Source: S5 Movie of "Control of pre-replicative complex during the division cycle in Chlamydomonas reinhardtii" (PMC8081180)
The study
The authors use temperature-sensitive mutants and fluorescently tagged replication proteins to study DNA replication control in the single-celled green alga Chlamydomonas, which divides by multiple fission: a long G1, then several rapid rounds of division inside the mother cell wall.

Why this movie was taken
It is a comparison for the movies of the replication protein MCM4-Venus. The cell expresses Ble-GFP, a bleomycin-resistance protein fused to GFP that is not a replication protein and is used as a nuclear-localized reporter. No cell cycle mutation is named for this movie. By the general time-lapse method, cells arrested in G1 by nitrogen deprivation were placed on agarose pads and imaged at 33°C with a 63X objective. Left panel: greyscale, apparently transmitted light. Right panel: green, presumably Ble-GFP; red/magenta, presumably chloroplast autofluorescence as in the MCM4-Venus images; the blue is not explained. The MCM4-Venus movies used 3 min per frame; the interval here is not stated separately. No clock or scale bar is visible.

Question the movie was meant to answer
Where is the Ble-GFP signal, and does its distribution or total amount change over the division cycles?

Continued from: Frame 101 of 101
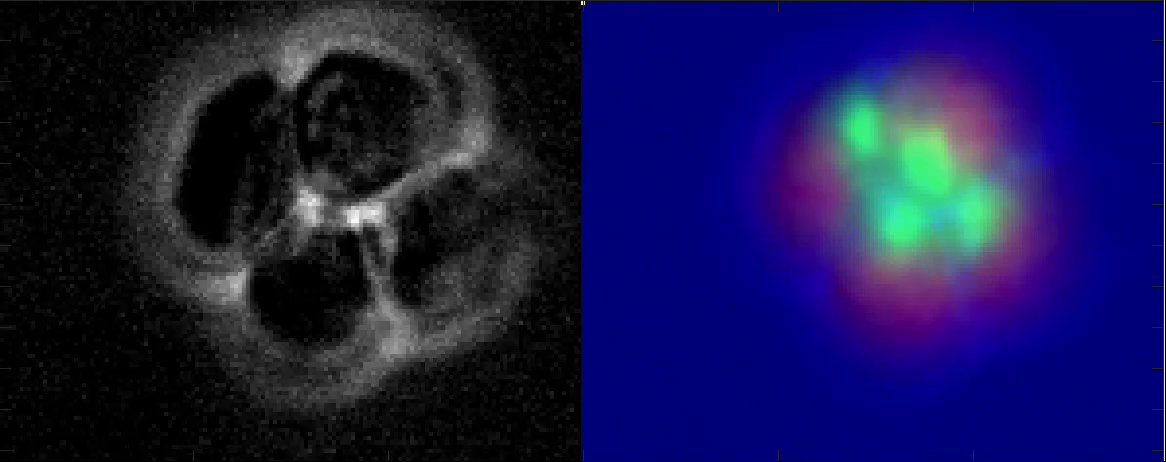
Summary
Chlamydomonas grows in a long G1, then divides repeatedly inside the mother wall. Here one cell made four daughters through two mitoses, each followed by cleavage. Through frame 75 it had one nucleus in its cup-shaped chloroplast. Nuclear Ble-GFP rose steadily up to the first mitosis, while the cell's area grew by only about a quarter. The nucleus shifted slightly toward the open end of the cup by frame 74 and jumped further at frame 75, consistent with known premitotic migration. At frame 76 Ble-GFP spread into the cytoplasm, and by frame 77 it had returned in two sister nuclei, probably through a leaky envelope or paused import, followed by re-import. Cleavage began at once: the chloroplast base was notched at frame 77, and by frame 83 it was divided and both margins were indented. At frames 89–90 both nuclei dispersed their Ble-GFP together, giving four nuclei by frame 93. By frame 101 clefts separated four rounded daughters, but none had hatched. If the interval was 3 minutes, the movie lasted about 5 hours and the mitoses were about 40 minutes apart. This matches the 37 ± 3 minutes measured between first and second spindles at 33°C (PMC9448001).

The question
Largely answered for location, partly for amount. Ble-GFP is concentrated in the nucleus before division (frames 1, 40, 74), between mitoses (frame 83) and afterwards (frame 101). It leaves only at frame 76 and frames 89–90, then returns to the daughter nuclei. Brief mitotic dispersal is therefore not unique to replication proteins: in the companion MCM4-Venus movie the signal also disperses for about a frame at each mitosis. In the cdc27-6 companion movie, Ble-GFP disperses and stays dispersed to the end, so its return probably needs mitotic exit driven by the anaphase-promoting complex.

The displayed total of Ble-GFP roughly doubles between frame 1 and the first mitosis, while chlorophyll rises only about a tenth. Accumulation thus precedes division, unlike MCM4, which is known to accumulate as cells enter division. Neither dispersal is accompanied by a visible fall in the total. The second dispersed total is about a sixth below the first, but chlorophyll falls similarly, so focus or bleaching may explain it. Saturated nuclei and a single focal plane prevent finer measurement, and one cell cannot show variability.

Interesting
1. The cell divided twice after modest visible growth (frames 1–74). It may have already passed commitment, after which further growth is known to be optional for at least one division (PMC10977881), or nitrogen recovery may loosen size control. The growth estimate is rough, from one focal plane. Measuring volume in many cells, with and without prior starvation, against daughter number would test this.

2. The two daughters entered the second mitosis in the same frame (frame 89), although one furrow became clear a frame before the other (frames 91–92). A shared signal set before cleavage, such as inherited regulators, could keep the nuclei in step after the cytoplasm is partitioned. I am confident of the near-synchrony, less so of the one-frame furrow lag, which focus could mimic. Faster three-dimensional imaging, with cleavage blocked in some cells, could show whether partitioning changes the timing.

3. The dividing pair appeared to turn inside the wall (frames 81–88), and later one nucleus moved away from the central junction (frames 93–101). Basal bodies or microtubules might reposition cells or nuclei. Confidence is low, because tilt and focus could mimic both. Labelled basal bodies and microtubules, plus microtubule-disrupted cells, would distinguish these.

